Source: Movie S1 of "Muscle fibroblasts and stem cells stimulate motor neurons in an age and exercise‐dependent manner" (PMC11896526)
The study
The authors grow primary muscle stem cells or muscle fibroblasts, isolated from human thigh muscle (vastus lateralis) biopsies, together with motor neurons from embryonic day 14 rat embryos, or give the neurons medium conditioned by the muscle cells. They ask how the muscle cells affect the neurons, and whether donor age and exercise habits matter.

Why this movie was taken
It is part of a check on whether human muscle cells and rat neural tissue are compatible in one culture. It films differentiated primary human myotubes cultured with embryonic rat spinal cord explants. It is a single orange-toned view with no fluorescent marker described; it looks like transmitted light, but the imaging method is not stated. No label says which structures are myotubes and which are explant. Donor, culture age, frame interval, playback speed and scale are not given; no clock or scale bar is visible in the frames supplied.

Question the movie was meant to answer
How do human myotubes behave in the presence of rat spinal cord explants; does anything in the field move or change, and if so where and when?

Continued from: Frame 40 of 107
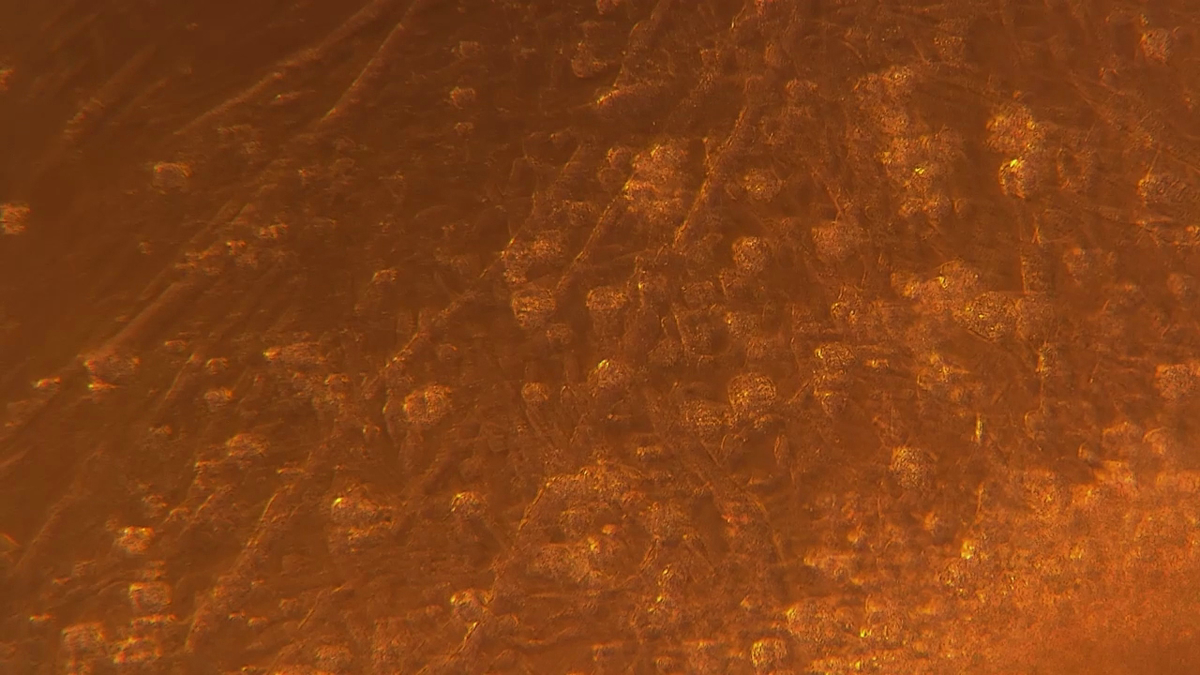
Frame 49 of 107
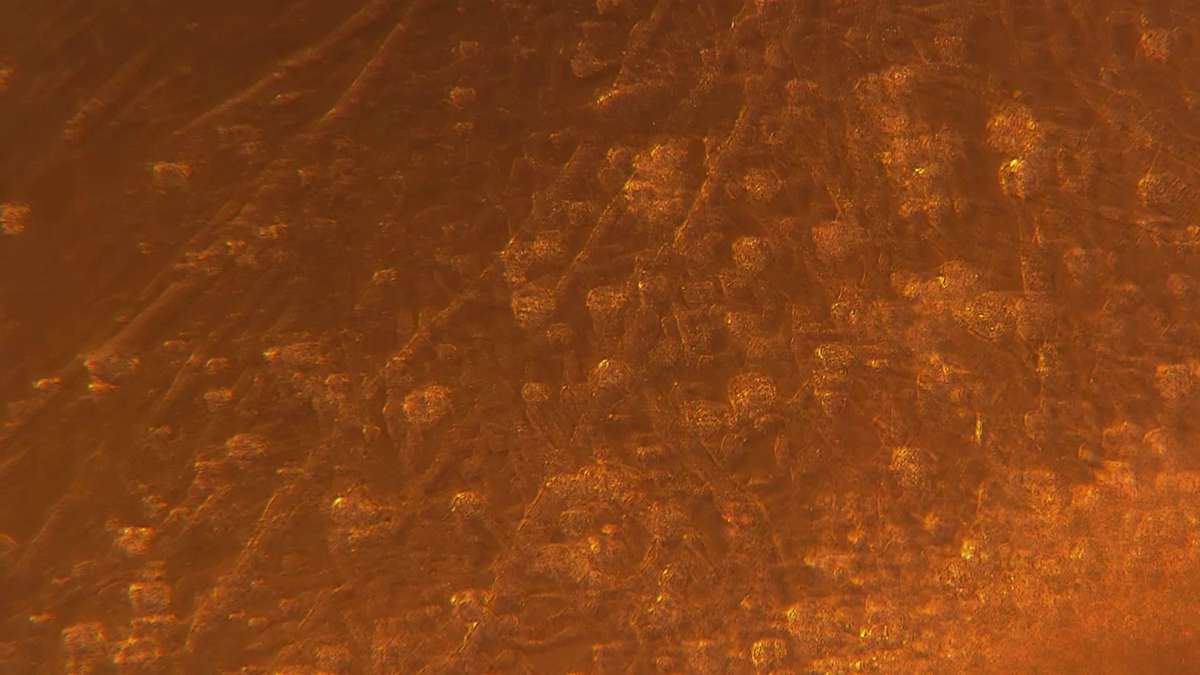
The muscle stays at rest over this interval. The rounded body at the lower end of the fibre beside the large granular clump keeps its position, with neither a further pull nor a return stroke. The long outer fibre and the oblique central fibre also hold still.

Near the presumed explant, the granular bodies and the margin of the dense mass change only in fine texture, no more than flicker, so no movement is visible on the possible neural side. That does not mean the neurons are silent, since their firing would not show without a reporter. The pause fits muscle resting between intermittent contractions, with calcium probably back in the sarcoplasmic reticulum, whether the missing trigger is neural or spontaneous.

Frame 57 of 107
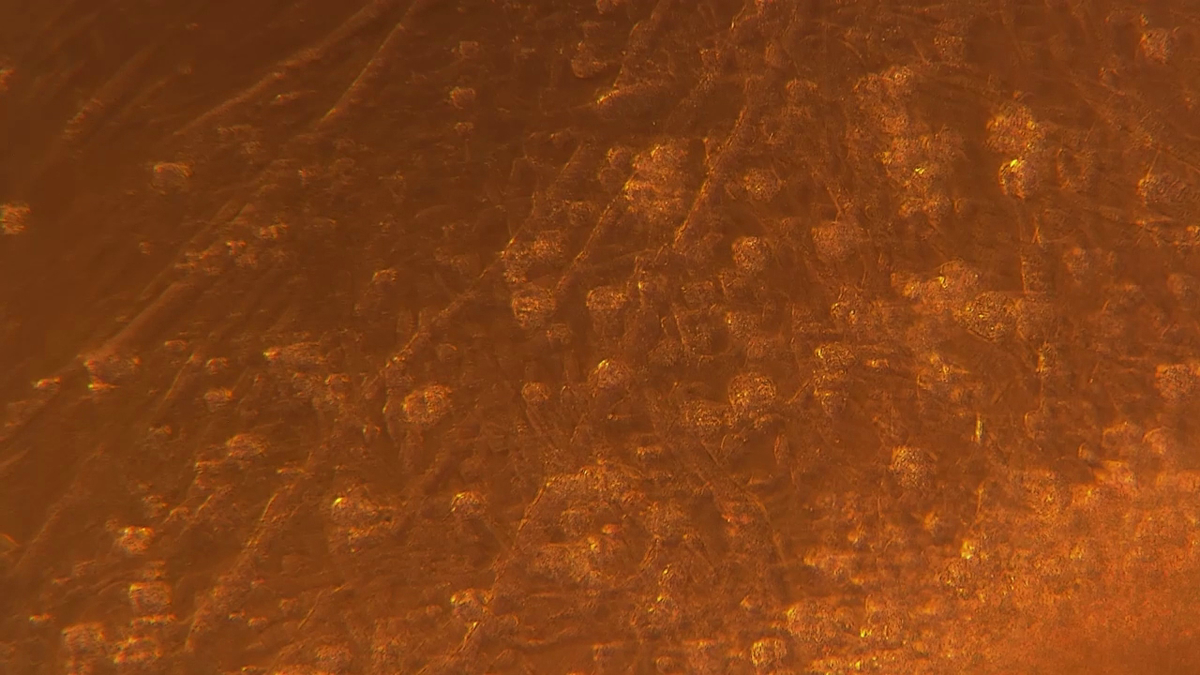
The muscle stays at rest through this interval as well. The oblique central fibre, the fibre beside the large granular clump and the rounded bodies around them all keep their positions. The fine texture softens slightly in the central culture and near the explant side, but nothing is displaced, so I do not count this as movement.

The first two contractions began about 26 frames apart, and a third at the same spacing would have fallen within this interval. It did not come, which argues against a steady rhythm and fits intermittent firing, though two events are few. The fibres also show no slow shortening, so calcium is probably low and few cross-bridges are engaged, rather than the muscle being held in contracture. Silence does not identify the trigger: motor neurons between bursts and myotubes between spontaneous depolarisations would look the same.

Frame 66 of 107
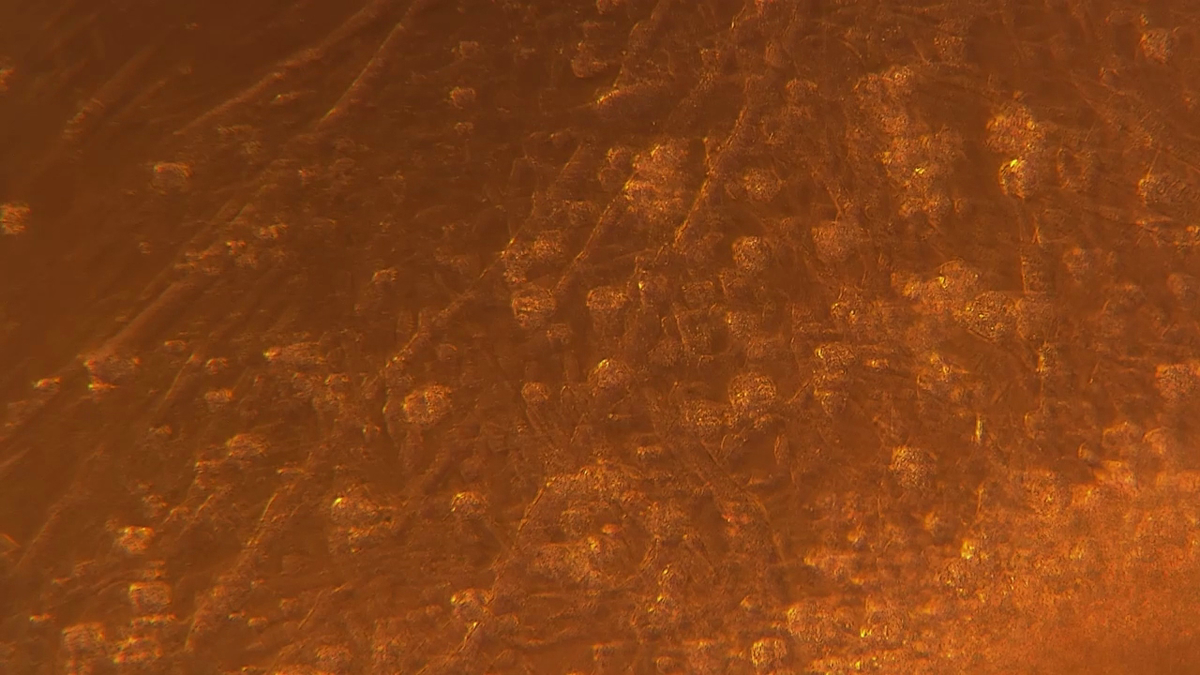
The muscle stayed at rest again: the central oblique fibre, the fibre beside the large granular clump and the bodies around them keep their positions. The tissue between the central fibres and the presumed explant changes only in fine texture, at the level of flicker, with no cell or process displaced.

This longer quiet spell helps in reading the earlier jerks. The rounded bodies do not wander while the muscle rests, so they are probably anchored to fibres or matrix rather than floating loose, and their earlier sudden shifts more likely needed a local pull. Resting myotubes probably keep calcium in the sarcoplasmic reticulum until the membrane reaches threshold again. No neurite or cell visibly advances either, but growth and crawling would be too slow to show if these frames span only seconds. The silence still fits either sparse motor neuron input or infrequent spontaneous depolarisation.

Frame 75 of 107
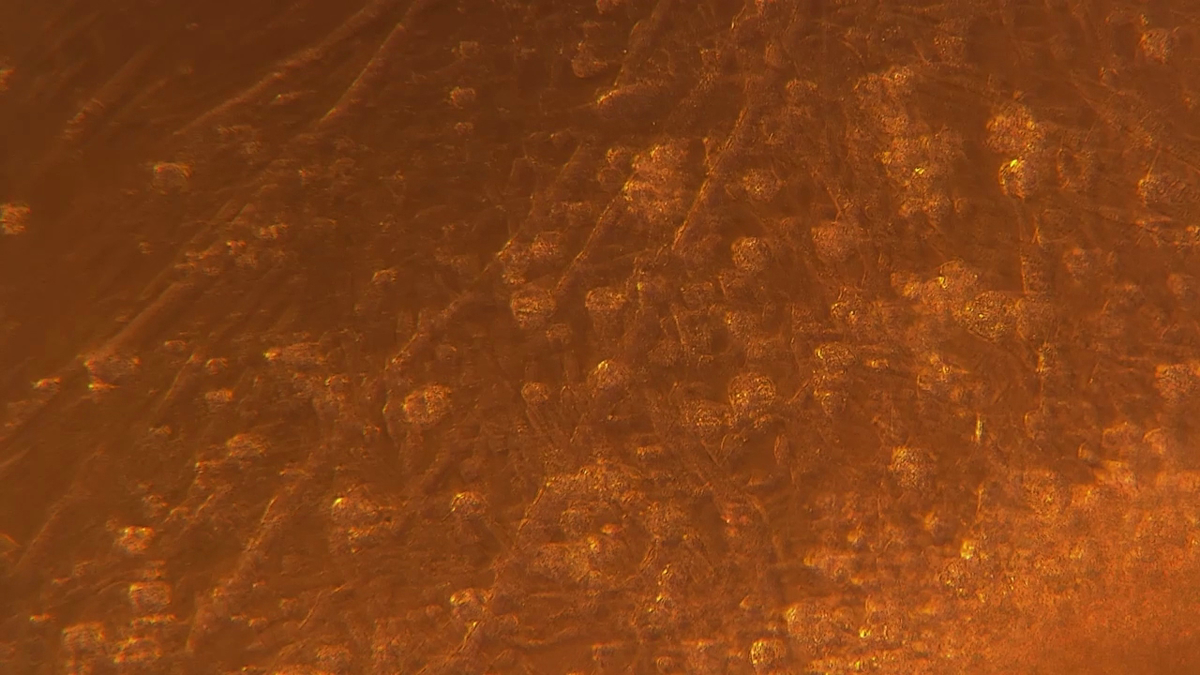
Several parts of the muscle layer start to move together at the end of this interval, after a rest lasting most of it. From about frame 73 the long outer fibre, on the side of the central bodies away from the explant, slides along its axis, its upper part first and its lower end within a frame or two. Almost at once the slender process and rounded bodies beside the presumed explant are drawn away from it. In the last frame the central oblique fibre and the bodies beside it also slip slightly toward the large granular clump, much less than in their earlier contractions.

The outer fibre and the explant-side tissue are the pair that stirred together once before, so this is probably a stronger activation of the same units, with calcium releasing from their sarcoplasmic reticulum nearly in step. Such coordination across still tissue would fit a shared motor neuron burst, as in human-rat cocultures whose contractions depend on acetylcholine receptors (PMC6151842). Mechanical linkage remains possible. The central fibre's small shift could be a weak contraction or a tug from its neighbours.

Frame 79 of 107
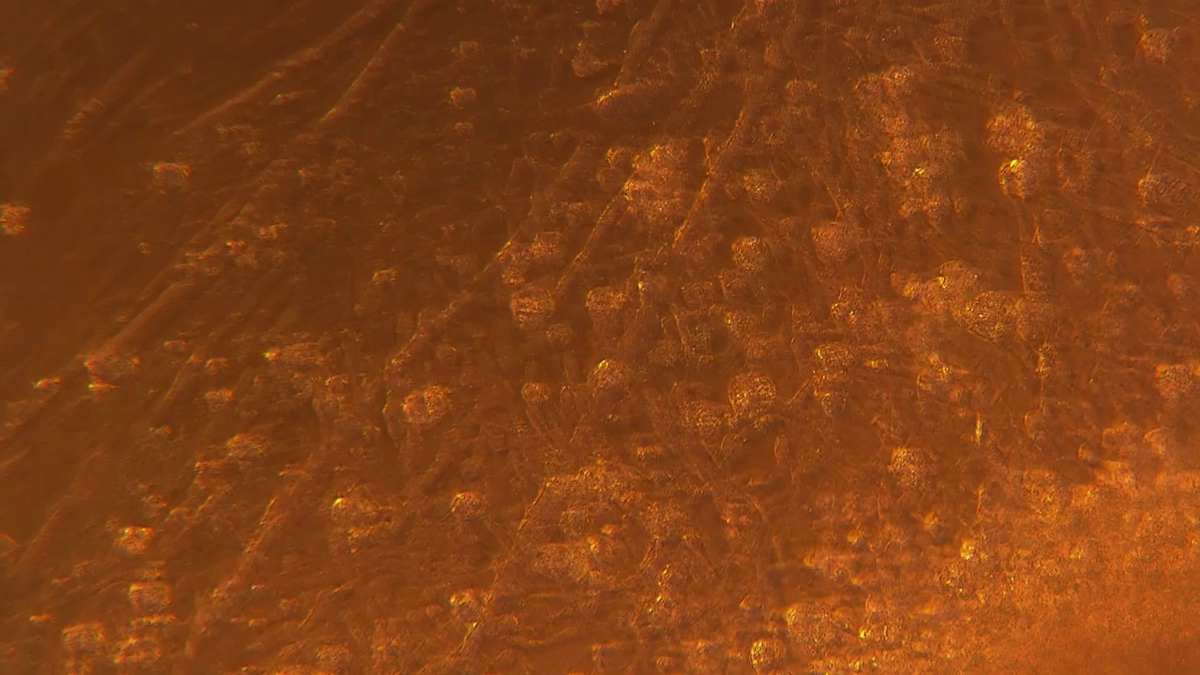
The muscle splits into two behaviours: the central fibre relaxes while the outer fibre and the explant side stay engaged. The small pull on the oblique fibre and its neighbouring bodies fades over these frames and they are back near rest. The long outer fibre keeps its upper displacement and its lower end slides farther along the axis. The process and bodies beside the presumed explant also move farther away from it, and the margin of the dense mass begins to follow by a smaller amount.

Movement that falls off into the dense mass suggests the explant is being pulled by muscle attached near its edge, not contracting itself. The outer units probably hold calcium high and keep cross-bridges cycling, perhaps through repeated activation, while the central fibre's calcium has been cleared. Passive slack that has not yet recoiled could look similar. Fibres farther out do not move, so this is not drift. Activity at different sites is thus overlapping but not locked together.

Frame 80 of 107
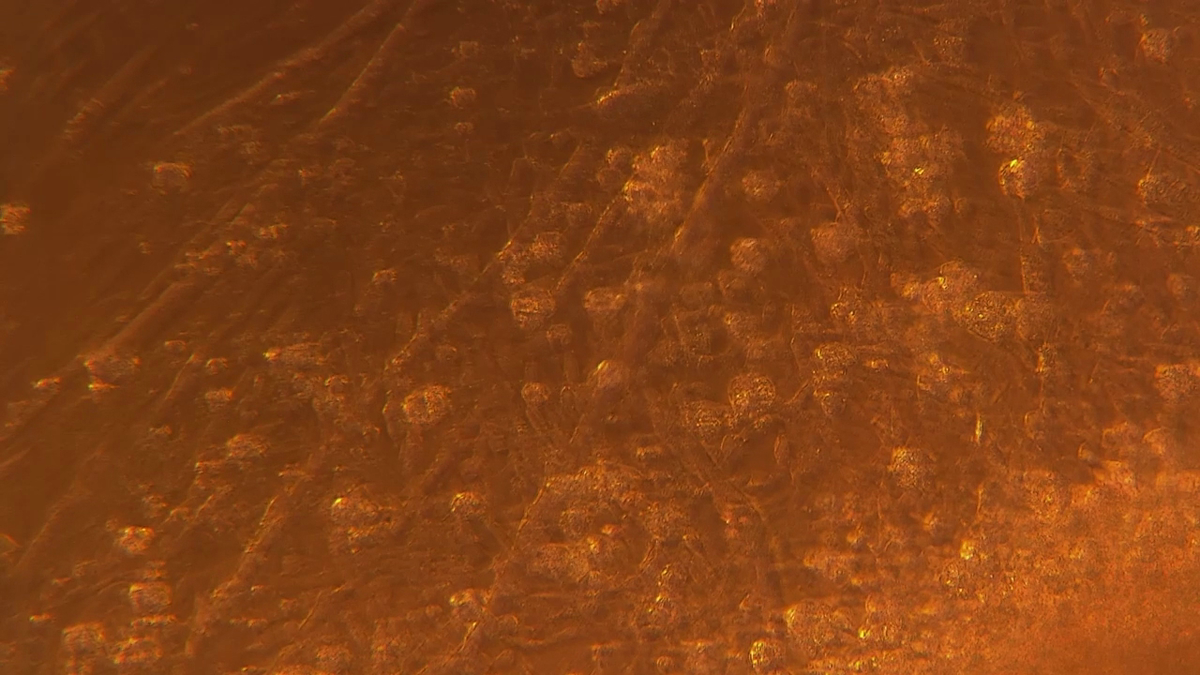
The central myotube fires again, ending its long pause between large contractions, with onset within a single frame. The lower part of the oblique fibre abruptly smears, and the fibre, its flanking bodies and the bright-capped body all start down the axis toward the large granular clump. This closely repeats the start of the second contraction, which suggests the same contractile unit, with a membrane spike again probably releasing calcium along one fibre.

This time the rest of the layer is not quiet. The long outer fibre's lower end, the tissue beside the presumed explant and the margin of the dense mass also step farther in their earlier directions, while the most distant fibres stay in place. A video refresh falls on this frame and probably makes those steps look sharper than they were. The central fibre now joins muscle that was already engaged, as a spreading motor neuron burst might produce; tension passed on through the matrix or the fibre's own depolarisation could do the same. It clearly stayed excitable through its silence.

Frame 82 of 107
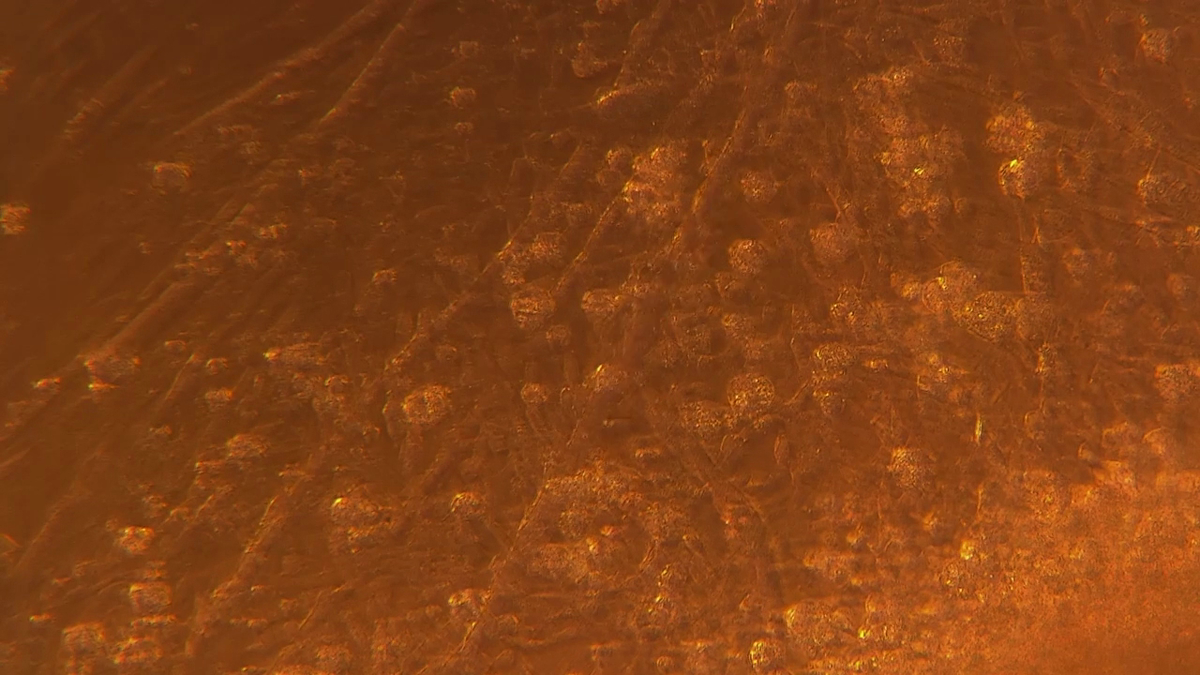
The central myotube reaches full shortening. The oblique fibre and its flanking bodies are pulled toward the large granular clump by about a sixth of a body's width, and the bright-capped body by about a fifth. They match the extent and direction of the first two contractions. Most of this happens in the first frame, after which the movement slows toward a plateau.

The same limit reached a third time supports an all-or-none response of one unit against an elastic load, with cross-bridges cycling on calcium-activated thin filaments. Meanwhile the long outer fibre and the tissue beside the presumed explant stay displaced, so at least three sites are now pulled at once, the widest activity so far. All are drawn roughly the same way, away from the explant, with the margin of the dense mass following slightly. Overlap on this scale is consistent with common neural drive, and also with fibres joined mechanically; no synapse is visible to decide.

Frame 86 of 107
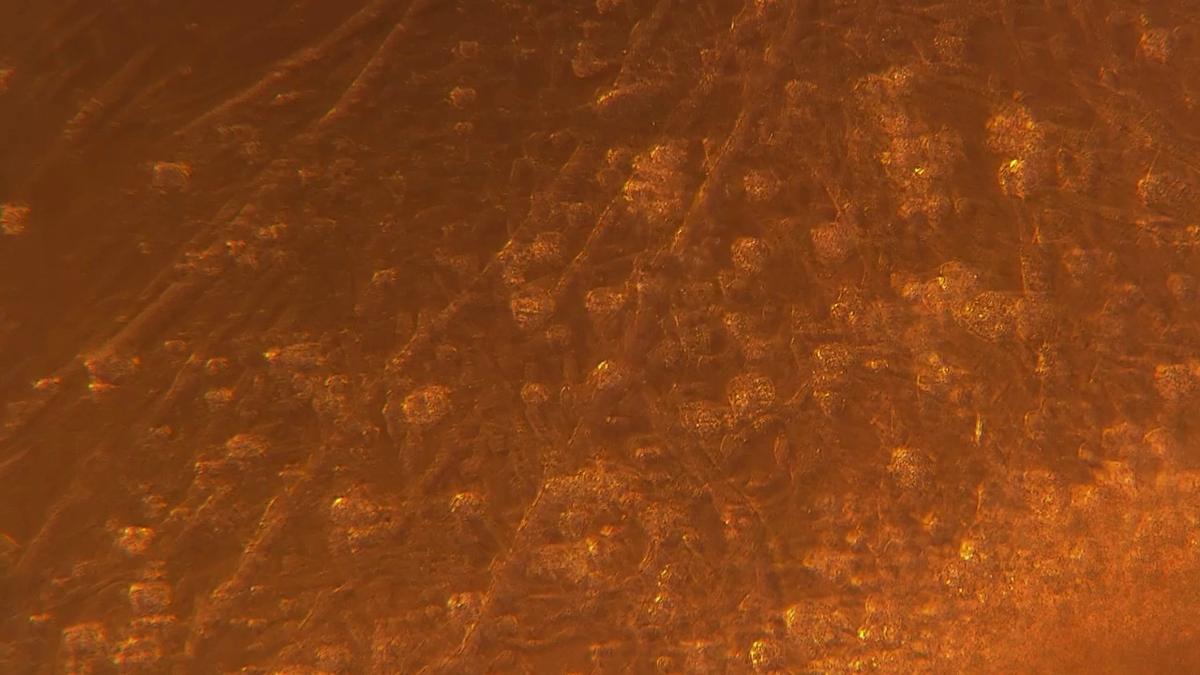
The central myotube relaxes steadily through this interval. The oblique fibre and the bodies on either side of it slide back up the fibre axis, recovering roughly two thirds of their displacement. The bright-capped body has come back about half way. As in the first contraction, the fibre bordering the large granular clump lags, still moving toward its own maximum while the centre returns, so a pull passing outward through the matrix, or a second unit firing later, fits again.

The tissue beside the presumed explant does not relax; it is drawn slightly farther away from the dense mass, and the long outer fibre stays displaced. Calcium is therefore probably being cleared in the central fibre while cross-bridges elsewhere stay engaged, or while slack there has yet to recoil. A common trigger could start these units together, but they clearly do not end together. The gradual return separates this from the more abrupt, refresh-sharpened steps seen earlier.

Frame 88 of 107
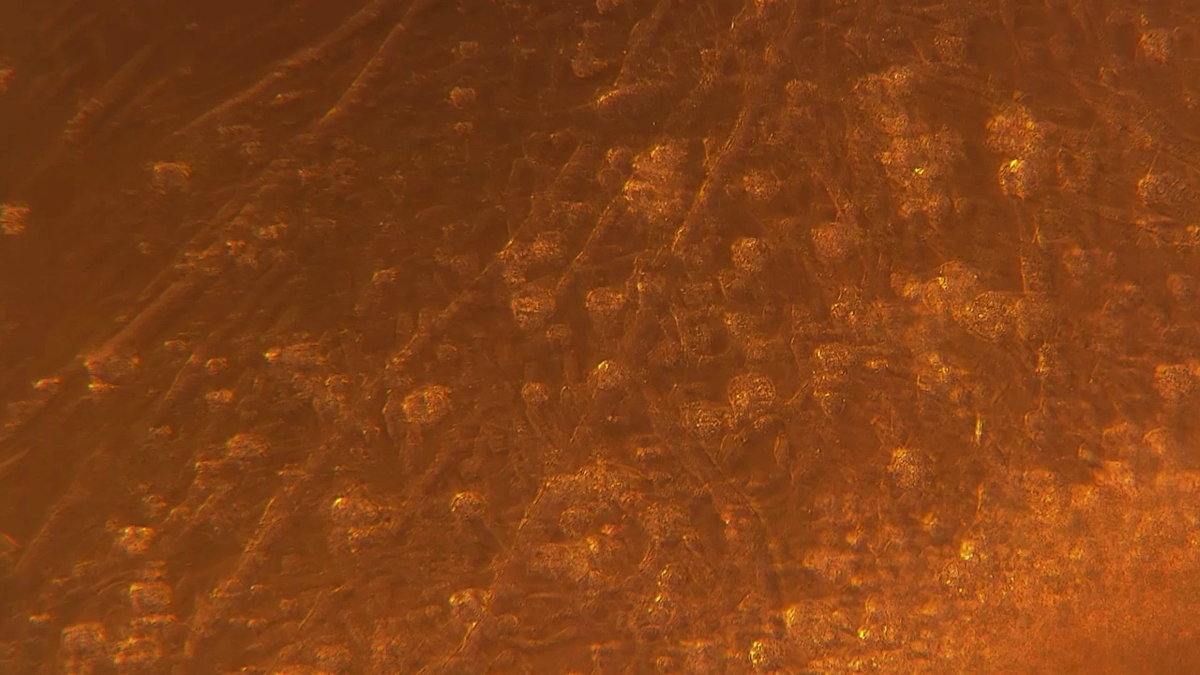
The central myotube nearly completes its relaxation. The bright-capped body slides back through about half of its remaining displacement, and the late-moving tissue beside the large granular clump returns almost to rest. The oblique fibre and the bodies flanking it settle just short of their resting positions and stay there.

The small remainder could be a little residual tension, with some cross-bridges still attached, or the steady pull of the surrounding tissue. That tissue is still engaged: the process and bodies beside the presumed explant are held at close to their greatest distance from it, and the long outer fibre remains displaced. The sharpening of edges in the final frame coincides with a video refresh and is not a new stroke. Fast recovery in one fibre beside sustained displacement in others suggests units with different activation or different elastic surroundings. It does not identify the trigger.

